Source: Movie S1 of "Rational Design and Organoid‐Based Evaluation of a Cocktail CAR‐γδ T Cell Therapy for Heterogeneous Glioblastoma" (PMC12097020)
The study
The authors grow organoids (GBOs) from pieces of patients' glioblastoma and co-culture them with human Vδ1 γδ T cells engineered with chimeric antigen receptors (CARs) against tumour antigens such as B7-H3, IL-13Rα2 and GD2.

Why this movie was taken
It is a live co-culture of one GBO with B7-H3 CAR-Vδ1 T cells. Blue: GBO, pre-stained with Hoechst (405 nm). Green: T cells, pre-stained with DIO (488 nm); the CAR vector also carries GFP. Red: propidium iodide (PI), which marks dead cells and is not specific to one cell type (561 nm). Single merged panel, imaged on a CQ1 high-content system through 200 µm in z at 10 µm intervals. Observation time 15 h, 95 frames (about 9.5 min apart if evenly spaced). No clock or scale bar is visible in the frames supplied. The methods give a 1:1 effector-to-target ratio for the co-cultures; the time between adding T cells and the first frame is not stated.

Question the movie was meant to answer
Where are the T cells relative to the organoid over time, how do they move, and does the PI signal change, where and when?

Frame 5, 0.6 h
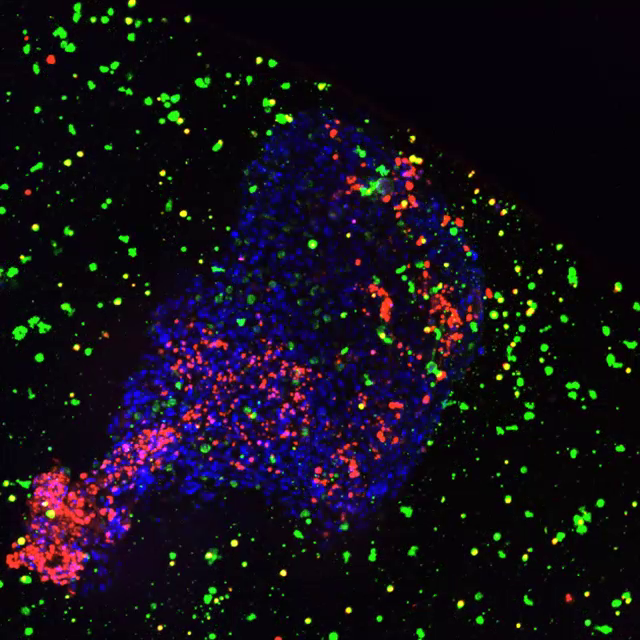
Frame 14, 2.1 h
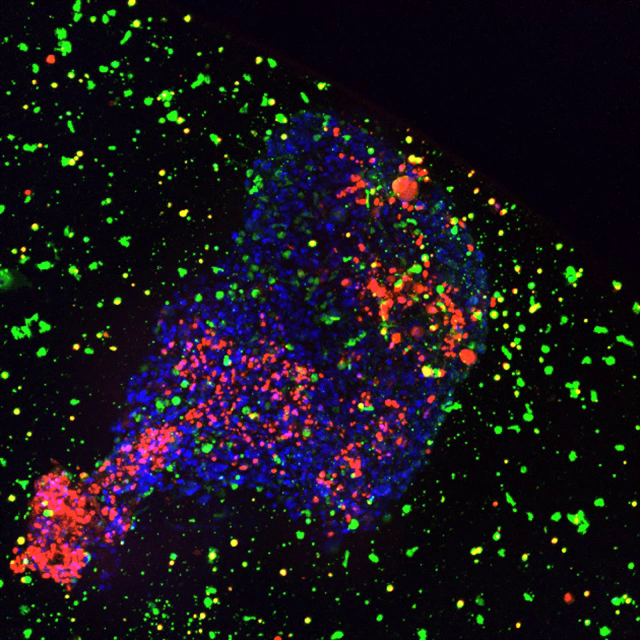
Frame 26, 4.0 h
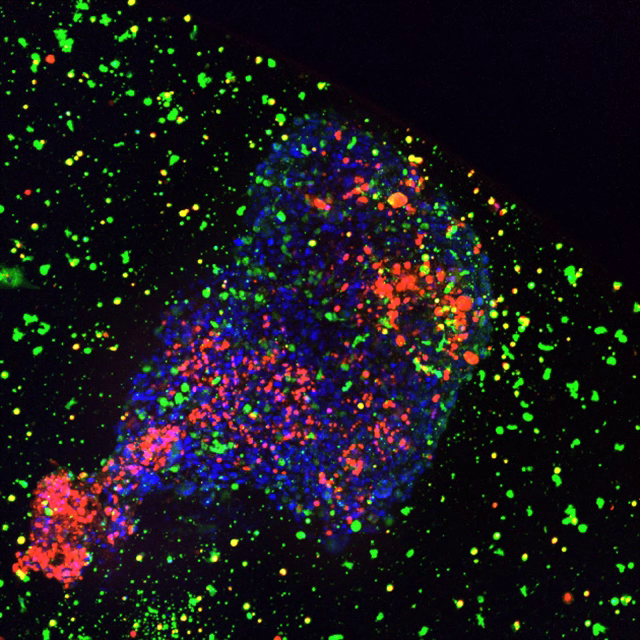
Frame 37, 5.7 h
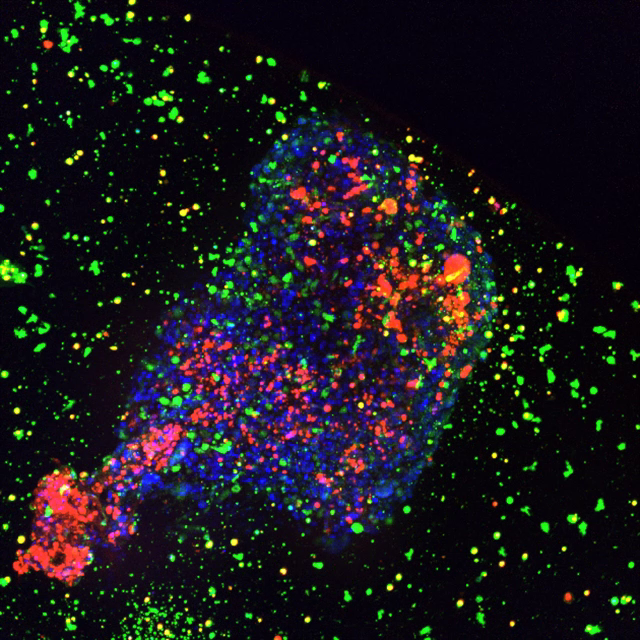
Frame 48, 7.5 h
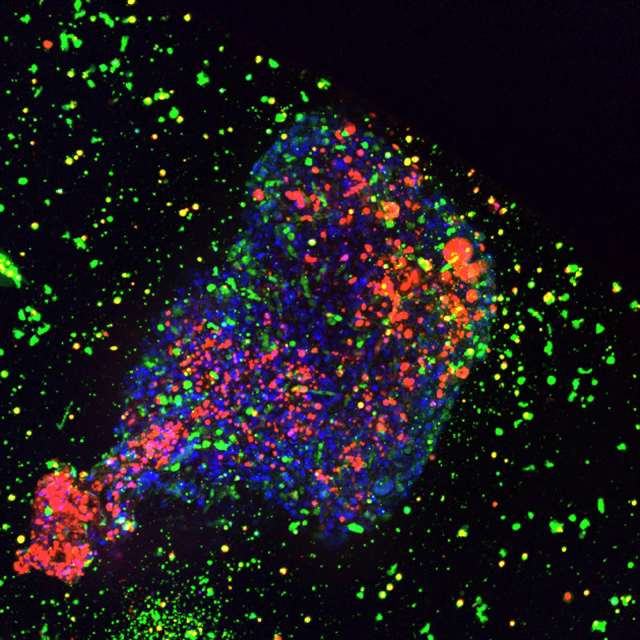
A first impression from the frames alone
A pale, enlarged, PI-negative state repeatedly comes just before sudden PI flooding. Seen: at three separate places a pale rounded body with weak mixed signal appears near labelled cells, then turns strongly PI-positive at the next one or two time points. Inference: dying cells may pass through a short visible pre-lytic state in which swelling or altered dye handling precedes PI-permeable rupture. Delayed rupture after perforin injury or gasdermin activation would fit. It could serve as an early death marker, placing the hit before PI. The three examples were selected, and pale bodies that never take up PI were not counted.

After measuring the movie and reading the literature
A few cells look pale before the death-dye floods in
In one tumour-organoid movie, 2 of the 11 largest sudden death-dye events began as a pale round body one or two frames (about 10 to 20 minutes) earlier and 3 more showed other dim changes, but most newly dim patches never took up the dye, so this is an occasional prelude and not a reliable warning sign.

The tests this claim needs most, volume, depth, faster frames and a control without T cells, cannot be run on one merged movie. The one that could, following pale patches forward, went against it: 3 of 83, 1 of 68 or 4 of 450 newly brightened patches became PI-positive within three frames, depending on definition. That exceeds roughly 0.1% at random sites, but nearly all do not convert. The detector also picks up T cells and debris, so it is a rough bound.

The PI floods themselves are real. A detector blind to the reader's list ranked the three sites first by size, and the full set comes to 11 large bodies. A pale round body precedes PI in 2 of them. One is the reader's first example. The other was not listed: a ghost at frame 4, ringed in green at frame 5, filled at frame 6. Two more, at frames 67 and 8, brighten in the nuclear stain without rounding. At frame 28 red has been climbing for about five frames, so that cell was not PI-negative. Frames 41 and 52 show no clear precursor, frame 23 is a red neighbour spreading, and frame 69 is ambiguous.

Blue exceeds the 95th control percentile in 5 of 11 bodies, against about half a body expected, but one overlaps green label and one is the ambiguous case. The average over 13 large detections shows no blue rise (p=0.90), nor do smaller events. A minority therefore shows it, not the population.

Swelling before PI is unproven. Nor do most bodies clearly balloon afterwards: leaving out dye filling, robust growth is seen in 2 of 11, with frame 67 flat and several shrinking.

The best reading is varied lytic death, with early dye and permeability changes in some cells. Both round bodies have green rims beside labelled cells, and one stays green, so label mixing or a dying labelled cell is not excluded. Both also fall in the first hour, when overall PI signal is still rising steeply. T-cell distance shows no significant excess (p=0.13). Cause, cell type and mechanism are untested.

The source paper's Figures 6 and 7 and legends report infiltration and endpoint killing, not this sequence. The nearest opened work is NK-cell killing with blebs around PI leak (PMC8323222); pyroptosis also couples dye entry and swelling (PMC5682879), but human glioblastoma lines resist it (PMC12182582). What remains new is only the setting.

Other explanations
1. Projection or label mixing: a DiO-labelled T cell, its membrane or an out-of-focus cell over the dying body, or the pale body is itself a labelled cell. For: both round pale bodies have a green rim and touch bright green cells; (433,366) stays green and turns yellow; f5 green at (387,186) exceeds PI bleed; T cells overlie f28. Against: f67 and f8 precursors are mainly blue and red fills the same outline. About 25% as the main account; not excluded for the two round bodies.
2. True pre-lytic swelling before PI, as the reader proposed. For: 2 of 11 bodies are round before PI saturates. Against: no earlier cell outline was measured, so enlargement before PI is unproven; f67, f8, f41 and f52 show no round stage. About 12%.
3. PI still equilibrating early: mean red rises 10.7 to 22.8 between frames 1 and 9, and both round bodies and f8 fall in this period. A cell permeable earlier might look pale until PI arrived. Cannot explain f28 or f67. It weakens the two best examples.
4. Pure artefact (compression, drift, repeated frames): under 3%; frame differences are even, drift steps 1.7 px, bodies persist.
T-cell proximity: median 4 px for 11 bodies against 8.5 px for controls, p=0.13: no demonstrated excess.

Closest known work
Nearest, opened: PMC8323222. NK cells attacking MCF7: large target blebs precede rupture within 4-8 min; PI leak 1-1.5 min after actin loss; granzyme-induced necroptosis. Same: visible target change around PI entry under killer-cell attack. Differs: NK, 2D, 30 s frames, mechanism tested.
Opened: PMC5682879, macrophage pyroptosis: permeability coincides with onset of swelling, larger dyes enter more slowly, swelling continues after dye entry. Differs: no killer cell.
Opened: PMC12182582, human glioblastoma lines largely resist GSDME pyroptosis, against assuming gasdermin here.
Listed only, not opened: PMC3171411 (perforin effects on membranes without PI uptake); PMC9849137 (engineered T cells tracked in patient organoids).
Left as new: only the setting (CAR-Vdelta1 T cells in a glioblastoma organoid), without mechanism.

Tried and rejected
General precursor: rejected on averages over 13 large, 16 mid and 47 small events. Predictor of death: 1 of 68 to 3 of 83 convert, though the patch detector also catches T cells, debris and out-of-focus cells and is only a rough bound.
My own first reading that bodies mainly swell after PI was too broad: excluding dye filling, growth is robust in 2 of 11. I had also set aside (433,366) as a labelled T cell; viewing it showed a pale ghost before PI, in favour of the reader.
T-cell proximity excess: not shown, p=0.13. Drift and repeated frames: no sign. A search for Hoechst-bright, PI-negative dying cells gave nothing used.

